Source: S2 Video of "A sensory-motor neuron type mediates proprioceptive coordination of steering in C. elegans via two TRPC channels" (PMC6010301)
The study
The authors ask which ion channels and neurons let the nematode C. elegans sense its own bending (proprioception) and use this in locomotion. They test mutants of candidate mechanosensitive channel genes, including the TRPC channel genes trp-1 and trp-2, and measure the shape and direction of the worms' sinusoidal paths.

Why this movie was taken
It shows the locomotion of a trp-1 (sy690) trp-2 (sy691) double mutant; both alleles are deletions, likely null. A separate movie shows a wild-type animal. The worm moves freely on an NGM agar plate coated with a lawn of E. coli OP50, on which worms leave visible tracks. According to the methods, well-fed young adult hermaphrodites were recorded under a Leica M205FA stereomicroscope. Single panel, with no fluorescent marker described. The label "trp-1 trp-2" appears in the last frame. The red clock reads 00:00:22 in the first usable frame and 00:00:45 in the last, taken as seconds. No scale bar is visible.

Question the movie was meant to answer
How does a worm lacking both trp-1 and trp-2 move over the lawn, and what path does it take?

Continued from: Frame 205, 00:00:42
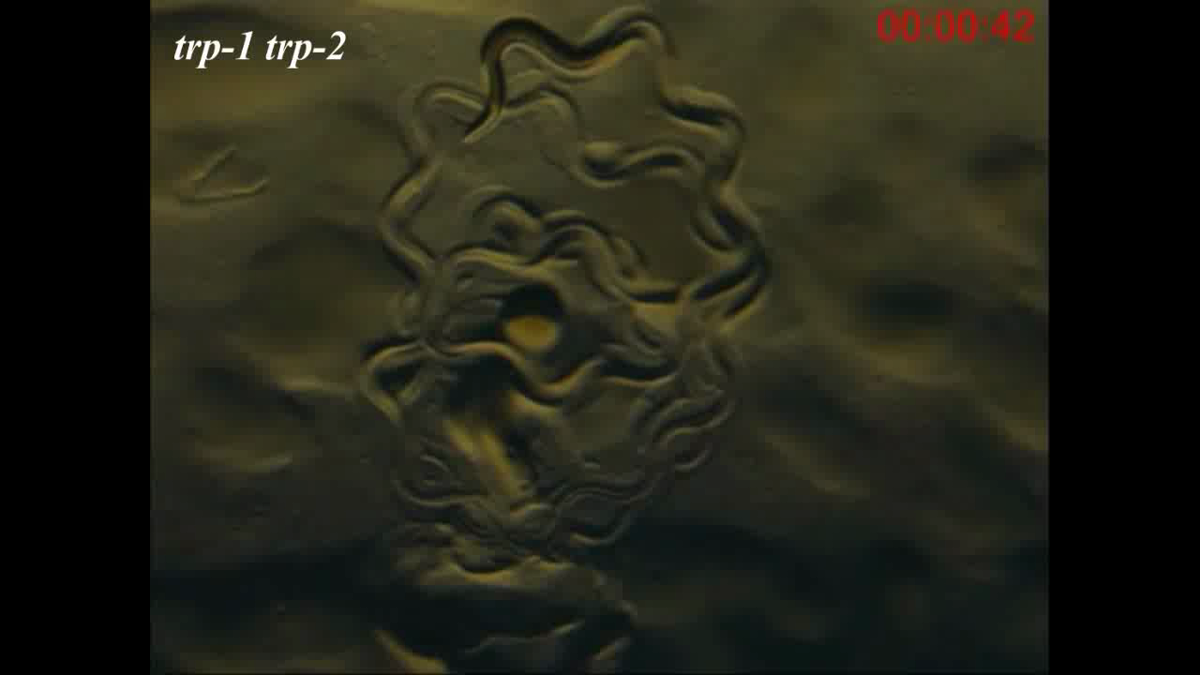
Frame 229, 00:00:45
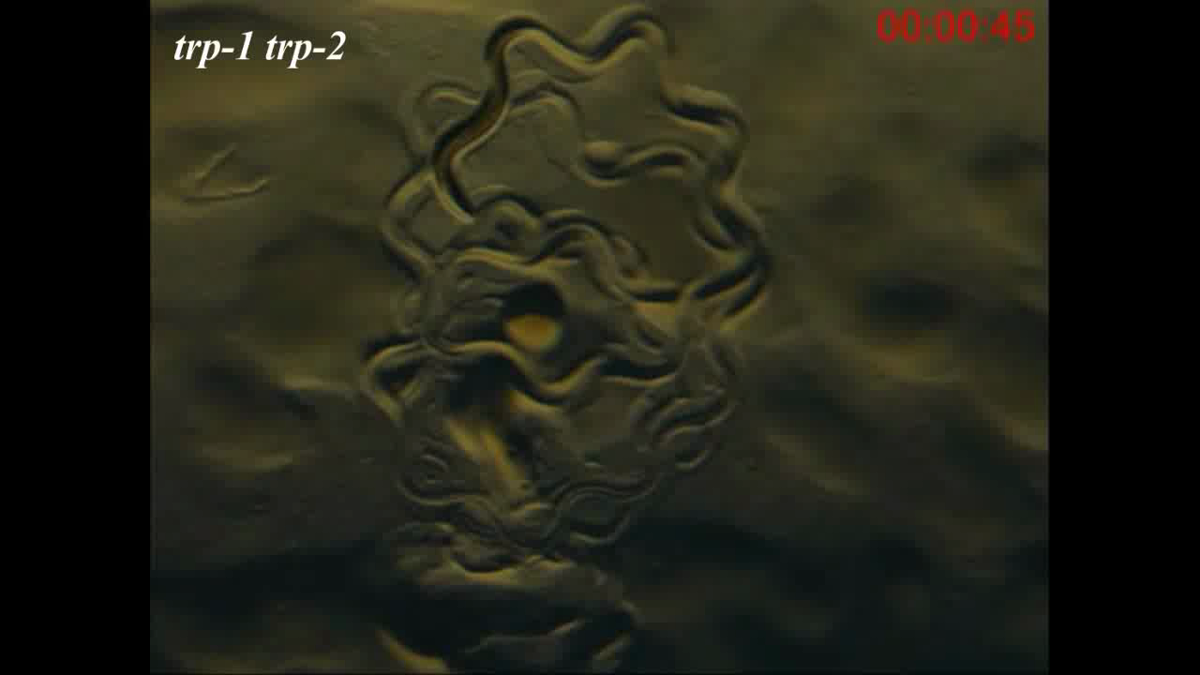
The mutant undercorrects once more, turns back into its own tracks to complete a second, larger loop, and then begins to back up. The outward bend left open at 00:00:42 grew only to about 55-60 degrees, well short of the hook before it. On reaching an older groove, the head turned inward through nearly a right angle instead of following that track, though the groove's edge may have prompted the turn.

The body slid through both bends until the head, in a fresh outward bend, met the grooves at the ring's edge. During 00:00:44 forward motion stopped and reversed: the head drew back and curved inward while the tail slid back into its own groove by roughly a sixth of a body length. Because head and tail moved together, this is the start of a reversal, not just a nose flick. The motor circuit can therefore switch direction without TRP-1 and TRP-2; contact with the tracks may have triggered it, but a spontaneous reversal would look the same.

Across the movie, alternation and wave propagation survive without TRP-1 and TRP-2, but every inner bend exceeds the outward one that follows, giving a looping path. The companion wild-type animal bends about equally to both sides and crawls almost straight. Unbalanced curvature feedback, probably in head motor circuits, would explain the difference. Which side is ventral cannot be judged here.

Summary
A crawling worm alternates dorsal and ventral bends, starting at the head, and passes each one toward the tail. If opposite bends are unequal, the path curves. In this trp-1 trp-2 mutant, propagation and thrust survived: bends stayed nearly fixed on the lawn while the body slid through them at about 0.3 body lengths per second. The imbalance appeared first at the head. Between 00:00:22 and 00:00:34 the animal left the old ring, arced outside it and turned back in, closing a loop. At 00:00:36 it bent outward by about 75 degrees and turned away from its old groove, so the outer side still worked. Deeper inner bends at 00:00:39-00:00:42 brought it round again, and at 00:00:44 it met its own tracks and began to back up. Every inner bend exceeded the outward bend after it: inner bends averaged about 100 degrees and outward ones about 60. TRP-1 and TRP-2 probably supply curvature feedback that balances the two sides, likely in head motor circuits, but neurons and channels were not observed.

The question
The mutant crawls forward with deep, well-propagated but unequal bends, and its wavy path loops repeatedly in one direction, turning by roughly 35 degrees per cycle and more than a full circle in 22 seconds. The movie answers this clearly for this animal: 00:00:30 shows the turn into the ring, 00:00:34 the nearly closed first loop, and 00:00:44 the second. The companion wild-type animal bent by about 105 degrees to each side and crawled almost straight for eleven cycles. The older ring suggests the same looping before filming, although its maker was not seen. Why it loops is answered only partly: one animal of each genotype, on differently marked lawns, cannot show that losing the channels causes it, nor whether the bias is dorsal or ventral.

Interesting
1. The mutant's inner bends averaged close to wild-type depth, while its outward bends were little more than half as deep. The main fault may be weak drive to the outer side, rather than an inner bend that fails to stop. Outward bends also varied, from about 20-35 degrees (near 00:00:33) to about 95 (near 00:00:25), so feedback may be weakened rather than absent. Moderately sure, since paths were traced by hand. Track head and body curvature over many cycles in wild type, each single mutant and the double mutant, then with neuron-specific rescue.

2. The head repeatedly crossed, ran beside or turned away from existing grooves (00:00:36, 00:00:42), so an internal turning bias seems to outweigh track guidance. Fairly sure for these encounters, less so in general, because some grooves may have prompted turns. Compare paths on smooth, unmarked lawns and on lawns with engineered grooves.

3. The animal began a reversal as its head met old tracks (00:00:44): head and tail slid back together by about a sixth of a body length. Confident of the backing, but not of its cause, which could be touch or chance. Film many track encounters at high speed, with touch-defective and wild-type controls.

